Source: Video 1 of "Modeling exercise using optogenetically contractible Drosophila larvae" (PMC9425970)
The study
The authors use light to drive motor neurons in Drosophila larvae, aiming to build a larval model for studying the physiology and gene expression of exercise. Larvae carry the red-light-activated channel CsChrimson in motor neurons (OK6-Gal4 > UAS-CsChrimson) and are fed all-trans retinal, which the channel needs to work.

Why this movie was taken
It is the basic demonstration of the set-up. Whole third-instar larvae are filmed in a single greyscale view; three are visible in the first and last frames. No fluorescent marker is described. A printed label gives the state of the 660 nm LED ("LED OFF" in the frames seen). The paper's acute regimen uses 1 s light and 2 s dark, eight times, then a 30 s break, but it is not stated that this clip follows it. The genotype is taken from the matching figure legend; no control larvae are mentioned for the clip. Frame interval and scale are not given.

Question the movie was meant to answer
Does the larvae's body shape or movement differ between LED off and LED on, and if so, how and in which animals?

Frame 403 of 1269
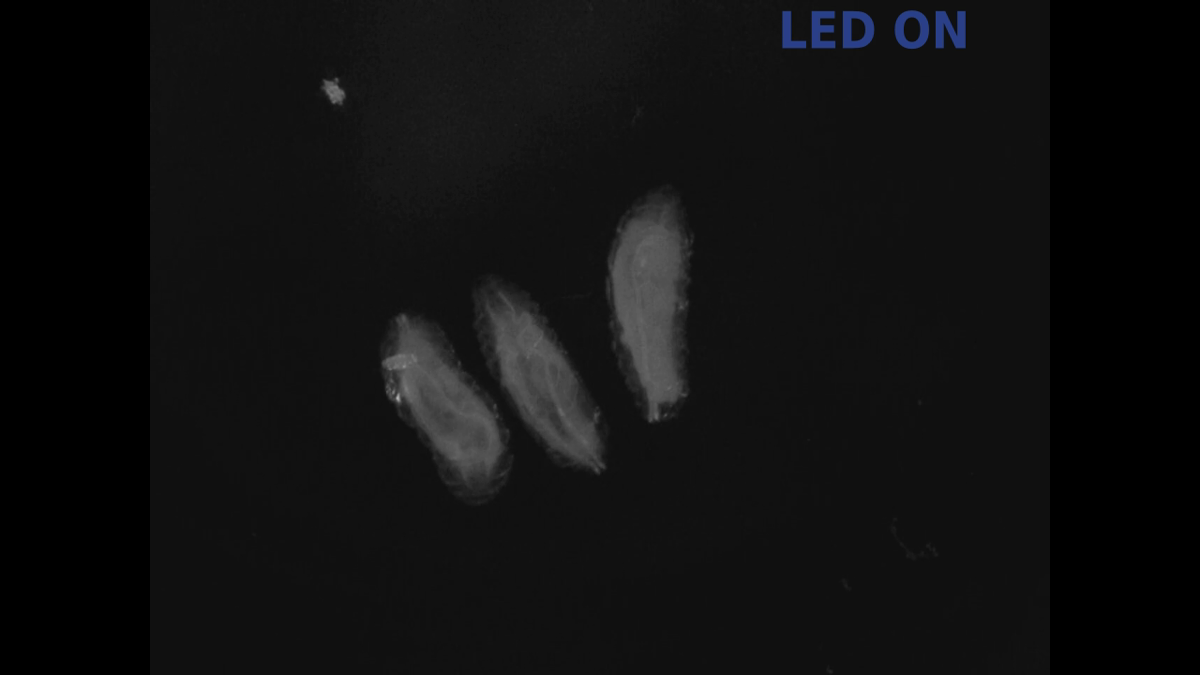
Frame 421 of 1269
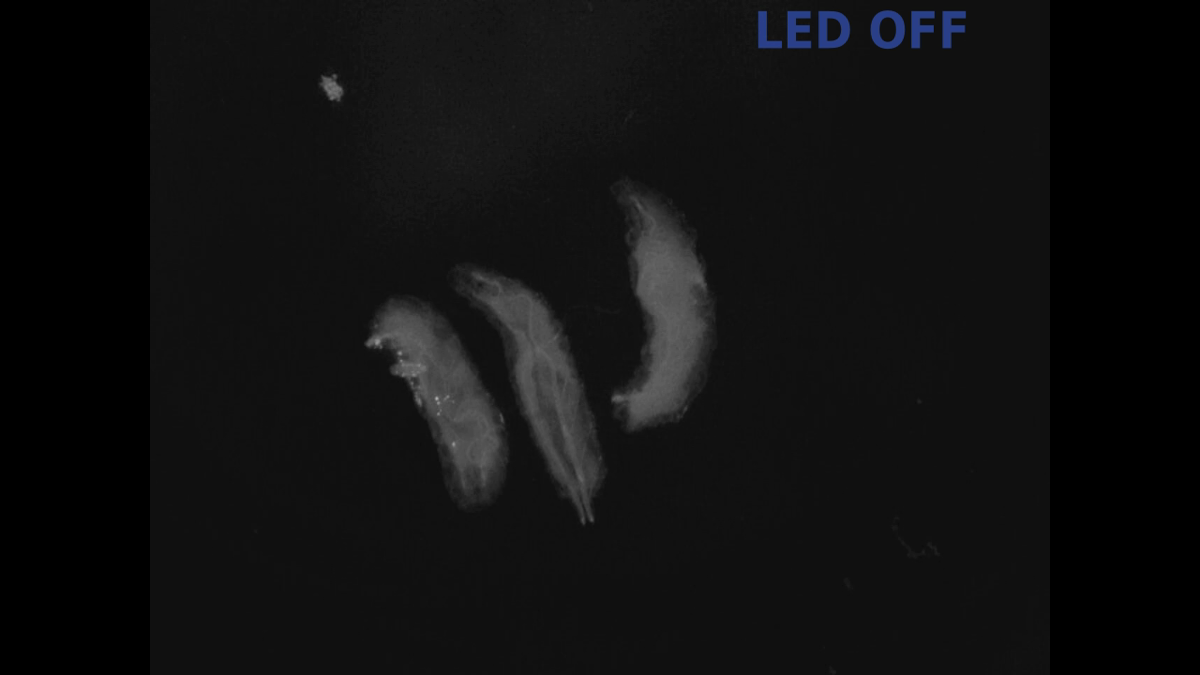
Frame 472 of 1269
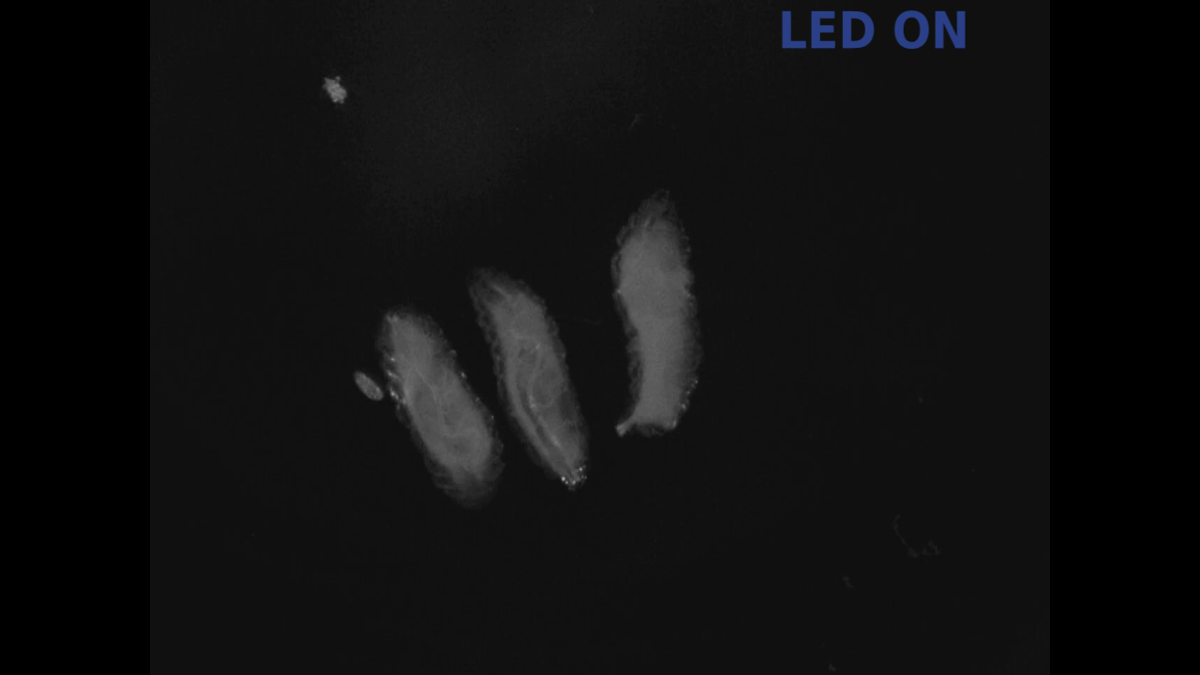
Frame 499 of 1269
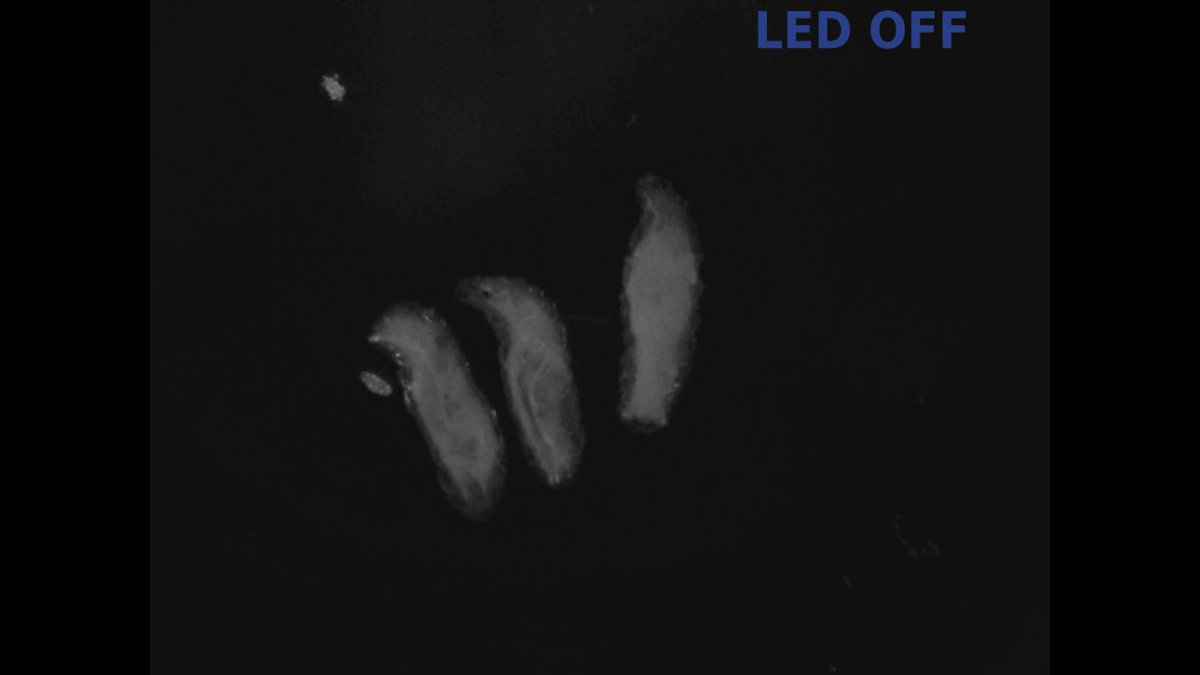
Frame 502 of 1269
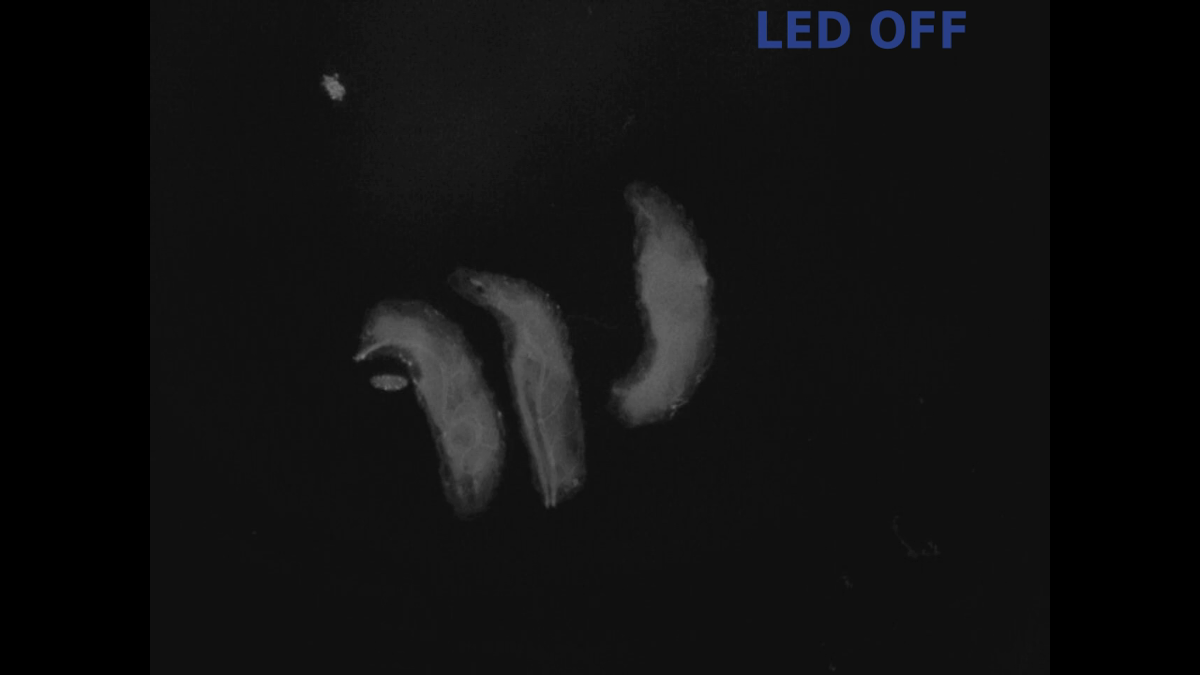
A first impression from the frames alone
Each larva returns to nearly the same individual posture after the third contraction erased it. Seen: at 458 the left-hand larva has a hooked tail, the middle larva a head bent toward it, and the right-hand larva a C with its tail stalk toward its neighbour. All are straightened and shortened at 472-494. By 502-529 all three have resumed closely similar shapes, each different from the others. Inference: the asymmetric motor command may persist centrally during imposed motor-neuron firing and reappear when it ends. Passive causes (body orientation, elastic set, capillary contact) could also do this. The right-hand larva did not restore its posture after the first pulse, when it seems also to have rolled.

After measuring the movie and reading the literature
Larvae spring back to the same curl
After the third light-forced contraction, three of three fly larvae went back within a fraction of a second to nearly their previous curls, but this happened to all of them after only one of three pulses, so a remembered posture cannot be told apart from the same recoil happening twice.

When light drives the motor neurons the larvae shorten and straighten; when it ends they lengthen and bend. Does each animal 'remember' its earlier bend? The deciding tests, many pulses from varied postures with central circuits silenced or recorded, cannot be run here, and the evidence is split.

The observation holds in 3 of 3 larvae after the third pulse. Left, middle and right are bent -35, -41 and -70 degrees before it, -1, +5 and +20 during it, and -49, -64 and -78 afterwards. Each matches its own earlier shape (mean difference 6.6 degrees) better than any shuffled pairing (11.8-16.0), though with three animals p cannot fall below 1/6. No splice explains it. Two corrections: all three end up more bent than before, and all three curve the same way, so the postures are less individual than described.

The other pulses do not show it. After pulse 2, 0 of 3 larvae return: they start at +10, +44 and -18 and end in the new curl. After pulse 1 the middle larva returns (8.8 degrees) and the right does not (71.8); the left was almost straight and is uninformative. Because the posture before pulse 3 is simply what pulse 2 left behind, 'return' and 'the same recoil twice' are confounded.

I still favour repeated recoil (about 55%), but less strongly than the pulse-2 result alone would suggest. Comparing shapes at equal times after release, the third recovery is closer to the pre-pulse posture than to the second recovery in 2 of 3 larvae, the opposite of what recoil predicts; the right larva agrees with recoil. Nor did pulse 1 produce the curl. I also tested whether lying on the side explains the bend. By eye the curl is dorsal in all three. In the middle larva body roll and bend do correlate (0.69-0.91), but it was also side-on while straight or oppositely bent, and the left larva shows no consistent relation. Roll is therefore not an established cause.

A persistent command or other history-keeping state (about 20%) and a reflex at light-off (about 22%) remain open. Contact is unlikely, since bending starts before the tail touches its neighbour. Whether the recovery is passive or active is untested; larval viscoelasticity and sodium-pump memory in model motor neurons only make each conceivable.

The paper passages read describe larvae as relaxed or contracted, and Fig. 1B, with five other larvae, looks mixed by eye. The nearest known result is relaxation to the original elongated state after motor-neuron ChR2 stimulation. What is left is recovery of bend, in three larvae and one pulse.

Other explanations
1. Asymmetric central command, or another history-keeping state, persists through the pulse (about 20%). For: own-animal match in 3 of 3 after pulse 3; equal-lag test favours pre-3 in 2 of 3; middle larva also returns after pulse 1 (RMS 8.8), and is 2 deg from its pre-3 shape 6 frames after release. Against: 0 of 3 return after pulse 2, right fails after pulse 1 (71.8), and 3 of 3 overshoot after pulse 3. Command never recorded.
2. Active rebound or reflex at light-off, including attempted righting (about 22%). For: fast, same direction in 3 of 3 after two pulses. Against: absent after pulse 1; righting is described as head-led over 3-5 s with rotation (PMC13600696), whereas left and right stay curled for hundreds of frames. Not separable from passive recoil here.
3. Contact or capillary pull (about 2%). The right larva's tail stalk reaches the middle larva, but bending has begun at 499-508 without contact and the left larva touches neither; 2 ml liquid with meniscus suppressed.
4. Artefact of repeated frames (about 1%): excluded by unequal shapes and the attached particle's displacement.

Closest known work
Nearest: PMC4971487 (passages read): ChR2 in larval motor neurons; contraction then 'relaxation to the original elongated state' after light off. Same: return after imposed contraction. Left as new: animal-specific bend, in 3 of 3 larvae after one pulse only. PMC13183466 (passages read): contraction-relaxation by perimeter, no shape recovery. PMC9199175 (passages read): larval body viscoelastic under stretch; supports the possibility of passive recoil, not bend. PMC13600696 (passages read): self-righting by head-led bending. PMC6736843 (passages read): C. elegans RIS activation holds posture; posture is not erased. PMC10239822 (passages read): modelled sodium-pump afterhyperpolarisation as activity memory of tens of seconds in fly larval motor neurons; a possible history mechanism, but not posture.

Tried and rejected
Pulse 3 as a clean memory test: rejected, because pulses 1 and 2 fail it and pre-3 is the post-2 shape. Equal-lag comparison to prove recoil: did not support it in 2 of 3 larvae. Roll as the general cause of the bend: supported by correlation only in the middle larva, with clear counterexamples, and inconsistent in the left; the index is unreliable in the right larva. Contact pull: bend starts without it. Splice: none at the event. No-pulse drift over 87 frames is only median 3.2-5.6 deg, so quiet larvae hold posture anyway. First segmentation merged touching larvae, replaced by opening plus watershed, which trims tail stalks. Frame rate is not given, so times are in frames.

